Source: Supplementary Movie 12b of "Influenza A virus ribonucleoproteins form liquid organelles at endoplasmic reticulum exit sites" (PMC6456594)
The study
The authors examine the cytosolic viral inclusions of infected cells, which are spots containing viral ribonucleoproteins (vRNPs: viral RNA, polymerase and nucleoprotein NP), and test their physical properties and how they respond to changes in the cell's environment.

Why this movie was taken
1,6-hexanediol is an aliphatic alcohol used to help tell liquid-like from solid-like condensates. A549 cells (human alveolar basal epithelial) were transfected with GFP-NP and co-infected with PR8 virus; a representative cell was filmed live at about 8 h post-infection (the figure legend says 10-16 h). This file is the recording after addition of 5% 1,6-hexanediol; companion movie 12a shows 1 min before it. Single grey-scale panel; the signal is GFP-NP, which reports viral nucleoprotein, including that in vRNPs. One frame every 2.0 s; the printed clock (min:s) runs from 00:00 to 13:44. Scale bar 10 µm. A white box may mark a cytoplasmic area of interest.

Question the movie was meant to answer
What happens, if anything, to the GFP-NP signal and the cytosolic viral inclusions during hexanediol treatment, where and when?

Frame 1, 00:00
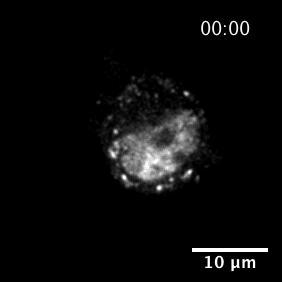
This infected lung epithelial cell is at the stage when influenza both copies its genome and exports it. In influenza infection generally, NP enters the nucleus and coats new viral RNA. The resulting vRNPs leave for the cytosol, where Rab11-positive membranes gather them into inclusions near ER exit sites [PMC10154025], probable places for the eight segments to meet before budding.

Both pools are visible here. GFP-NP fills a large, textured body about 12 by 7 µm, most likely the nucleus, with a dark void that is probably a nucleolus excluding NP. Around it, in a thin cytoplasmic rim, sit discrete inclusions of roughly 0.5-1 µm. Some are round, as surface tension would make a droplet, while others are elongated or clustered, perhaps touching neighbours or lying along membranes. Fainter, smaller spots are scattered through the wider cytoplasm on the opposite side, so vRNPs have probably already spread from the nucleus.

Hexanediol weakens the hydrophobic contacts that hold many liquid condensates together, so the test is whether these inclusions dissolve, shrink or persist. At 5% it also freezes chromatin in living human cells within minutes [PMC7898662], so loss of spots alone would not prove liquidity. At clock zero, the inclusions are still sharply distinct from the dim cytosol and about as numerous as before treatment. A very faint NP-containing lobe already extends beyond the rounded cell at the far side, where none was visible before treatment; it is probably an early bleb.

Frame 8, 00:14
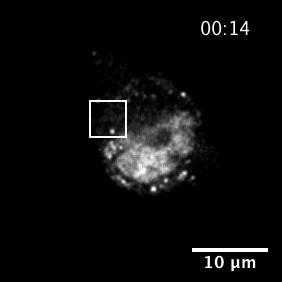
The larger viral inclusions survive the first 14 seconds, so they do not dissolve at once. The compact round inclusions beneath the nucleus and at its flank remain bright and separate from the cytosol. The cluster beside the nucleus keeps its NP but opens from an uneven clump into a loose ring of joined spots. The elongated inclusion along the lower nuclear edge loses its bright end and becomes thinner and dimmer. These could be vRNP condensates loosening, or membrane-associated inclusions being reshaped or tilting within the focal plane.

The faint spots in the wider cytoplasm fade gradually. Small inclusions might lose material sooner, but the cell also shifts slightly and the nuclear texture changes, so a focus change could explain part of this.

NP stays concentrated in the nucleus, with the probable nucleolus still dark, so there is no sign of wholesale nuclear leakage. The boxed cytoplasm is dim apart from one persistent inclusion beside the nucleus.

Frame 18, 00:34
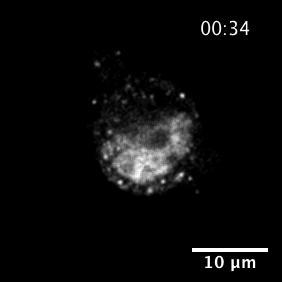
Hexanediol has still not cleared the viral inclusions after 34 seconds, but they respond unevenly. The largest change is in the lowest inclusion of the rim, one of the brightest at the start, which loses roughly half its contrast by 00:34 and blurs. Beneath the nucleus, the elongated inclusion becomes a compact, bright round spot by about 00:28. This could be a liquid vRNP condensate rounding up under surface tension, or a membrane-bound one retracting or turning end-on. Its recovery means the earlier thinning was probably not the start of dissolution.

Other inclusions lose contrast: the one in the formerly boxed cytoplasm dims steadily, by about a third, and the ring beside the nucleus fades to a diffuse patch with one bright spot left. Partial loss of vRNPs would explain this, as would drift out of focus.

Two spots brighten at the far cell edge by 00:18, and small spots become more evident across the wider cytoplasm, so the earlier fading there was not lasting loss. One of the edge spots lies in the faint lobe beyond the rounded cell and brightens and dims within seconds. It is probably a mobile particle crossing the focal plane, since four seconds is short for new assembly.

The nucleus retains its NP while its texture rearranges, showing no obvious release to the cytosol.

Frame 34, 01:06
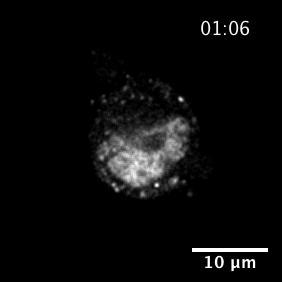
The viral inclusions still persist a minute into hexanediol, so most of their vRNPs have not dispersed, though individual inclusions continue to diverge. The compact one beneath the nucleus stays round and is brighter by 01:06, hard to reconcile with steady dissolution. Its elongated neighbour broadens and dims, while a single round inclusion along the lower rim gives way, from about 00:50, to two touching spots. That could be fission, or a second inclusion moving into focus beside it. The two spots at the far cell edge fade, but unevenly, with a partial return around 00:50-00:56, which fits focus drift better than melting.

The nucleus keeps its NP without a rise in cytosolic haze, yet it changes shape: the lower lobe fills out, and the dark void widens beneath a thin NP-containing band. Nuclear deformation, perhaps from osmotic or cytoskeletal stress, could do this, as could tilting; the void might be a fold rather than a nucleolus.

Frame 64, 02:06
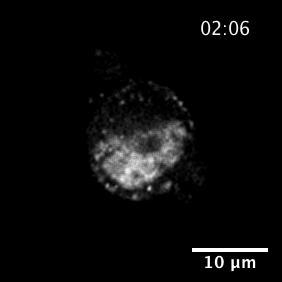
Two minutes into hexanediol, the cytosolic viral inclusions still hold their NP, so most vRNPs remain condensed or tethered. The compact inclusion beneath the nucleus stays sharp throughout, only slightly dimmer and less round at 02:06. Its broader neighbour keeps its place but loses contrast, perhaps by slowly losing vRNPs, or by bleaching or leaving focus. The two touching spots along the lower rim become a small curved cluster by about 01:36 and remain so. Persistent contact without merging into one round body hints at slow fusion or separate membrane anchors, and weakens the earlier idea of fission.

At the far edge, one bright spot gives way by 01:16 to a row of weaker spots that lasts, probably vRNPs lying near the cell surface as the focal plane or cell shape shifts.

The nucleus still retains NP, but the band above the void becomes fainter and more broken, leaving the void more rounded. Cytosolic haze does not rise, so nuclear reshaping or tilting remains likelier than leakage.

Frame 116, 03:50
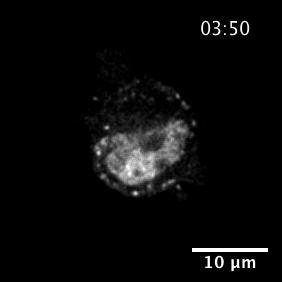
Nearly four minutes into hexanediol, the viral inclusions still hold concentrated NP, and some become more distinct. At the flank of the nucleus, a blurred group resolves between 02:24 and 02:58 into separate bright, round inclusions that persist. The inclusion just above them, in the boxed cytoplasm, sharpens by 02:40 and is still plain when the box returns at 03:34, having recovered part of the contrast it lost in the first minute. The vRNPs could be consolidating into compact bodies, but cell settling or focus drift could reveal existing ones just as well.

Beneath the nucleus, the formerly sharp compact inclusion dims after 02:24, while the one at the lowest rim, faded since the first minute, brightens, most clearly by 03:16. Its recovery means the earlier fading was not permanent dissolution, and these opposite changes argue against uniform loss. The broad neighbour narrows into a rod with a bead beside it by 03:32-03:50, perhaps splitting, or stretched along a membrane. A relaxed liquid droplet would tend to round up, so tethering or stiffness may hold this shape.

The nucleus retains NP but becomes more lobed, with an indentation deepening along its lower flank. Deformation by a stressed cytoskeleton is plausible. Cytosolic haze remains low, giving no sign of wholesale vRNP release.

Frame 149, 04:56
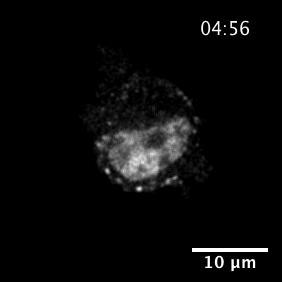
The viral inclusions still hold concentrated NP at nearly five minutes, and they keep changing individually rather than dissolving together. The lowest-rim inclusion stays compact and bright throughout, while the one farther up that rim sharpens from about 04:12. Over the same minute, the bright pair at the nuclear flank dims, and the isolated inclusion above it, the one marked by the box, falls to little more than half its 03:34 brightness. Such opposite trends fit a slow tilt or focus shift, although the fading inclusions could be losing some vRNPs.

The rod and bead beneath the nucleus draw together by 04:00, blur, appear as separate beads at 04:44 and form a chain again by 04:56. This weakens my suggestion of splitting. Neighbouring inclusions tethered to a flexible membrane would behave this way, touching without rounding into one drop.

The nucleus keeps most of its NP. Its upper edge flattens as the NP-containing band over the void becomes more complete, so the earlier thinning there was reversible, from reshaping or tilt. Beyond the rounded cell, a new smooth lobe of dim NP emerges at the edge of the boxed cytoplasm from about 04:00 and gains signal steadily, joining two fainter lobes elsewhere on the margin. These are probably blebs filling with NP-containing cytosol, though thin cytoplasm entering focus could look similar. The main cytosol does not fill with released NP.

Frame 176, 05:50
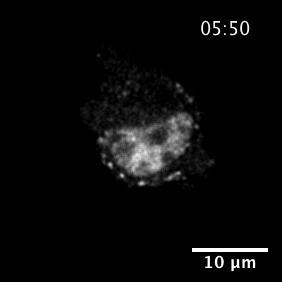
Most viral inclusions remain intact nearly six minutes into hexanediol, but the one in the boxed cytoplasm is lost: it fades to a weak smudge by about 05:15 and does not recover in this interval. The rim inclusions keep their order around the nucleus and move with it by less than a micrometre; the opposite margin shifts the same way, so the whole rounded cell is mainly drifting. The lowest inclusion stays bright, with brief fluctuations, while its blurred neighbour up the rim sharpens into a compact spot. vRNP loss is therefore not uniform: one inclusion disappears while others nearby hold their NP.

The chain beneath the nucleus loosens into beads around 05:04-05:14, then draws into a nearly continuous rod by 05:50. It has still not rounded up, so the vRNPs are probably held along a membrane, or the material is too stiff to relax.

The nucleus retains its NP, with the large void unchanged. The notch on its lower flank looks more like a second dark pocket from 05:14, probably a fold or another NP-poor region. Haze in the main cytosol does not rise, but the lobe beside the boxed cytoplasm keeps gaining diffuse NP and forms a smooth dome nearly 4 µm across. A bleb inflating with NP-containing cytosol would do this; whether any of that NP came from dissolved inclusions cannot be told here.

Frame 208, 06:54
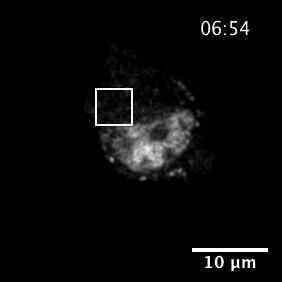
The inclusion population starts to thin in this interval, although several inclusions still hold their NP. Along the lower rim, one compact inclusion dims within about 10 s and is almost gone by 06:12, while its neighbour up the rim brightens until about 06:22, then weakens. The bright inclusions at the nuclear flank blur and fade more gradually, as do the small spots across the wider cytoplasm; the boxed region now holds no distinct inclusion. Summed inclusion contrast falls by roughly a quarter while the nucleus dims by only a few percent, so bleaching explains little. vRNPs may be dispersing from these inclusions, but local focus changes could produce similar losses.

The rod beneath the nucleus separates into beads by about 06:12 and stays beaded. It has alternated between these forms before, so flexible tethering remains likelier than hexanediol cutting a droplet apart. The lowest inclusion persists but loses about half its contrast.

The rim and lower nucleus move together by somewhat under a micrometre. The opposite margin moves less in the same direction, so whole-cell drift with slight narrowing fits. The nucleus retains NP around its void, and haze in the main cytosol does not rise. Diffuse NP in the lobe beside the boxed cytoplasm still increases slightly, so it is one place where dispersed NP could be going, though ordinary cytosol filling a bleb would look the same.

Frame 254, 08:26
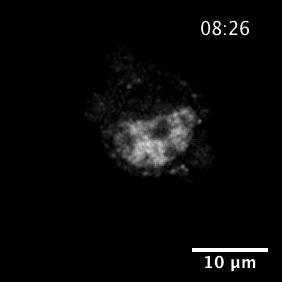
The rim inclusions now lose contrast more consistently, though they do not all disappear. The lowest inclusion and the one up the rim brighten together around 07:24, then weaken from 07:40. By 08:26 they are faint, blurred patches among weak spots. vRNPs may be dispersing or the inclusions breaking up; the earlier shared rebrightening means defocus could contribute, but the fine texture of the nucleus stays equally sharp, which argues against a general focus loss. The bead chain beneath the nucleus survives, loosening into an open cluster, and a compact inclusion beside the nuclear tip remains, so any dissolution is partial after eight minutes.

The nucleus retains NP while a dark pocket becomes clearer in its far lobe. Its lower edge and the rim shift by about half a micrometre, but the opposite side of the cell moves equally, so the cell is drifting as a whole. Diffuse NP in the smooth lobes beyond the rounded cell edge becomes slightly more evident, and these are probably blebs. A few weak spots also emerge in the wider cytoplasm, but released vRNPs cannot be told from spots entering focus.

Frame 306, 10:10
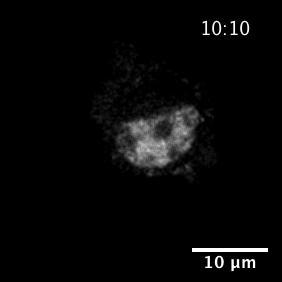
The remaining viral inclusions now fade together, including the most durable ones, which makes slow loss of condensed vRNPs more plausible than before. The bead cluster beneath the nucleus stays distinct but keeps rearranging until about 09:18, then weakens into faint, blurred patches by 10:10. The compact inclusion at the nuclear tip holds until about 09:18 and is only a weak spot at the end. Most small spots in the wider cytoplasm disappear, although one, visible since about 08:28, holds its place with fluctuating brightness. The bead cluster's earlier persistence therefore did not mean lasting resistance.

The nucleus dims by about a tenth, but the summed contrast of the inclusions falls by nearly half, so bleaching cannot account for most of the loss. Nuclear texture also stays sharp, so simple defocus fits poorly. The main cytosol darkens too, to about half its earlier haze, while the lobes beyond the cell edge hold most of theirs. Dispersed vRNPs are therefore not accumulating visibly around the nucleus; they could be too dilute to see, or have spread into the probable blebs. Fading over minutes, this late, could also reflect general hexanediol damage rather than direct melting of a liquid.

The nucleus keeps its concentrated NP, and its lower edge becomes smoother and rounder while the void and side pockets persist, suggesting continued reshaping without wholesale leakage.

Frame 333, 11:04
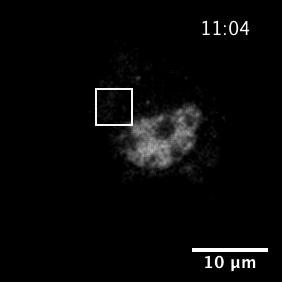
By eleven minutes, the bright inclusions around the nucleus have essentially lost their compact form. Those beneath it pass from weak clumps into faint granular patches, and the spot at the nuclear tip, still visible at 10:46, is barely detectable by 11:04. The vRNPs may have dispersed or broken into clusters too small to resolve. The nucleus dims too, so bleaching or defocus still contributes.

Clearance is not complete. The small spot that has held its place in the wider cytoplasm since about 08:28 persists and briefly brightens near 11:02, so it is a surviving vRNP cluster rather than a new one. Another, weaker spot shows just above the nucleus in several frames from about 10:46; it could be a further survivor entering focus or a small new cluster. The boxed cytoplasm shows only faint speckle, and its haze falls rather than rises.

The nucleus keeps its NP and dark void, but its outer lobe fades until the side pocket almost opens onto the cytoplasm. Without NP appearing outside, tilt or reshaping explains this better than rupture.

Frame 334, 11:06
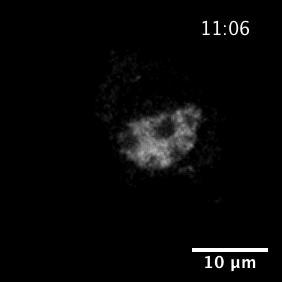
Little changes in two seconds, and the bright viral inclusions around the nucleus do not re-form. The small spot just above the nucleus drops below detection in this frame, and the one farther out in the cytoplasm is fainter and less compact. Both have fluctuated before, so a single dim frame does not show that either vRNP cluster has dissolved; small movements through the focal plane would be enough. The formerly boxed cytoplasm still holds only faint speckle, with no rise in haze that would signal a burst of released NP.

The nucleus keeps its NP and its large void. NP signal is again clearer around the outer side of the pocket that seemed about to open onto the cytoplasm, while the pocket on the opposite lower flank looks less distinct. A change this quick is within frame-to-frame noise or a slight focus shift, so it says nothing firm about nuclear shape, but it gives no support to rupture.

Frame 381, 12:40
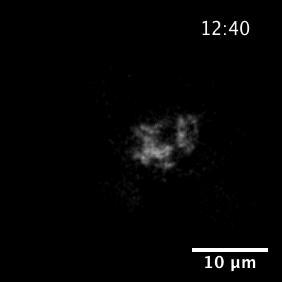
The nucleus now loses much of its visible NP, after the inclusions had already faded. Its NP signal stays fairly full until about 11:52, then dims and contracts, mainly from the upper and outer edges, leaving a profile about 2 µm narrower by 12:40. From about 11:14 a pocket opens on the lower flank. The band above the void thins, and void and pocket nearly join by 12:24-12:40, splitting the NP into two uneven domains.

Bleaching would not reshape the nucleus, and the brightest NP dims far less than the area shrinks. A focal plane grazing a lobed, tilting nucleus fits best: the wider cytoplasm and the earlier lobes fade as faint granular patches appear beyond the lower cell edge, probably other blebs or thin cytoplasm entering focus. Nuclear shrinkage, or NP escaping through hexanediol-damaged membranes and becoming too dilute to see, remains possible.

The small spot above the nucleus, undetectable a moment ago, is visible again around 11:12-11:16 before fading, so a little clustered NP outlasted the bright inclusions. No bright vRNP inclusions return, but with the nucleus fading too, their absence now says little about further dissolution; the earlier loss, while the nucleus was still well filled, is stronger evidence.

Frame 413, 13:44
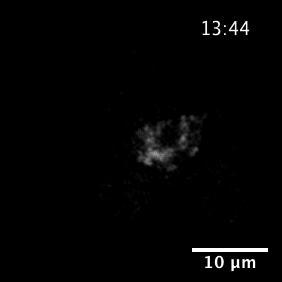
The nucleus still holds the main visible NP pool at the end, but that pool becomes dimmer and patchier rather than much narrower. The outer edge nearest the void-free side draws in slightly, and the far lobe breaks into separate patches around the persistent void. A weak NP link reappears beneath the void by 13:44, so the two domains I described were not permanently separated.

The far lobe's lower corner shows a small spot from about 13:12 that stands out more by 13:44. It could be nuclear NP left as its surroundings fade, or a vRNP cluster beside the nucleus; it is not clear evidence of re-formation.

The faint peripheral patches also weaken, so released NP is not visibly collecting there. NP signal over the nucleus falls by about two fifths in this last minute, many times faster than the slow dimming of the first minutes, so bleaching alone cannot explain it. The focal plane leaving the nucleus is the likeliest cause, though leakage remains possible. Overall, the inclusions persisted for minutes before fading: this argues against rapid hexanediol dissolution, while leaving slow or partial dispersal open.

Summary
In infected cells, NP coats new viral RNA in the nucleus. The resulting vRNPs are exported and, as other work shows, gather on Rab11-positive membranes into inclusions near ER exit sites [PMC10154025]. At 00:00, this cell held both NP pools: a concentrated pool in the probable nucleus, and discrete inclusions in the thin surrounding cytoplasm, about as many as before treatment. Under hexanediol, most inclusions persisted for minutes. They shifted, dimmed and rebrightened individually, and compact ones were still present at 05:50. From about 06:00 the population thinned. From 07:40 the rim inclusions weakened more consistently, and the remaining bead cluster and nuclear-tip inclusion faded between about 09:18 and 11:04. The nucleus dimmed modestly over that time but kept its overall shape, fine texture and dark void. After about 11:52 its NP also faded, and by 13:44 only patches around the void remained. Haze in the main cytosol never rose and eventually fell, while diffuse NP filled smooth lobes, probably blebs, beyond the rounded cell. Slow vRNP dispersal is plausible; focus drift and general cell damage could contribute, and bleaching only a little.

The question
The movie answers partly. The bright perinuclear inclusions did not dissolve promptly: they remain distinct at 00:00, 02:06 and 05:50. Most were lost between about 06:00 and 11:04, when only faint granules and a small spot or two remained. Between 06:00 and 10:44 the summed inclusion contrast fell by about three quarters while the nucleus dimmed by about 15% and stayed sharply textured, so bleaching or uniform defocus explains little of it. In the boxed cytoplasm, the one distinct inclusion lost about half its contrast in the first minute, partly recovered by 03:34, and was essentially gone by about 05:15, with only faint speckle at 06:54 and 11:04. In a companion cell filmed for ten minutes after ordinary medium, with a different reporter, inclusions persisted. In later work, 5% hexanediol dissolved influenza inclusions in cells fixed after 30 minutes [PMC10154025]. The 13:44 frame adds little about inclusions, since nuclear NP had faded too. Slow dispersal therefore fits, but one focal plane of one cell cannot establish it, or show that the inclusions are liquid.

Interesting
First, the inclusions beneath the nucleus alternated between rod and beads from about 03:32 to 09:18 without rounding into one drop. They may be tethered along a flexible membrane, or too stiff to fuse. The repeated shape change is fairly certain; its cause is not. Fast volumetric imaging with Rab11 and ER markers, plus FRAP, would test this.

Second, the nuclear NP outlasted the inclusions, then became patchy around a lasting void. Nuclear NP may be held by chromatin, which 5% hexanediol freezes and condenses in other human cells [PMC7898662], or by RNA, and the void may be a nucleolus. Confidence is low because the late fading, too fast for bleaching, looks most like the focal plane leaving the nucleus. Nucleolar and envelope markers with volumetric imaging would help.

Third, smooth lobes of dim NP stood beyond the rounded cell. One, faint at 00:00, was absent before treatment; another emerged beside the boxed cytoplasm from about 04:00, grew to nearly 4 µm and kept gaining NP until about 08:00. This may mean blebbing from hexanediol stress, and NP from dispersed inclusions could be entering them; blebbing has moderate confidence, the source of the NP low. A membrane dye, a permeability dye and a vehicle control would test this.

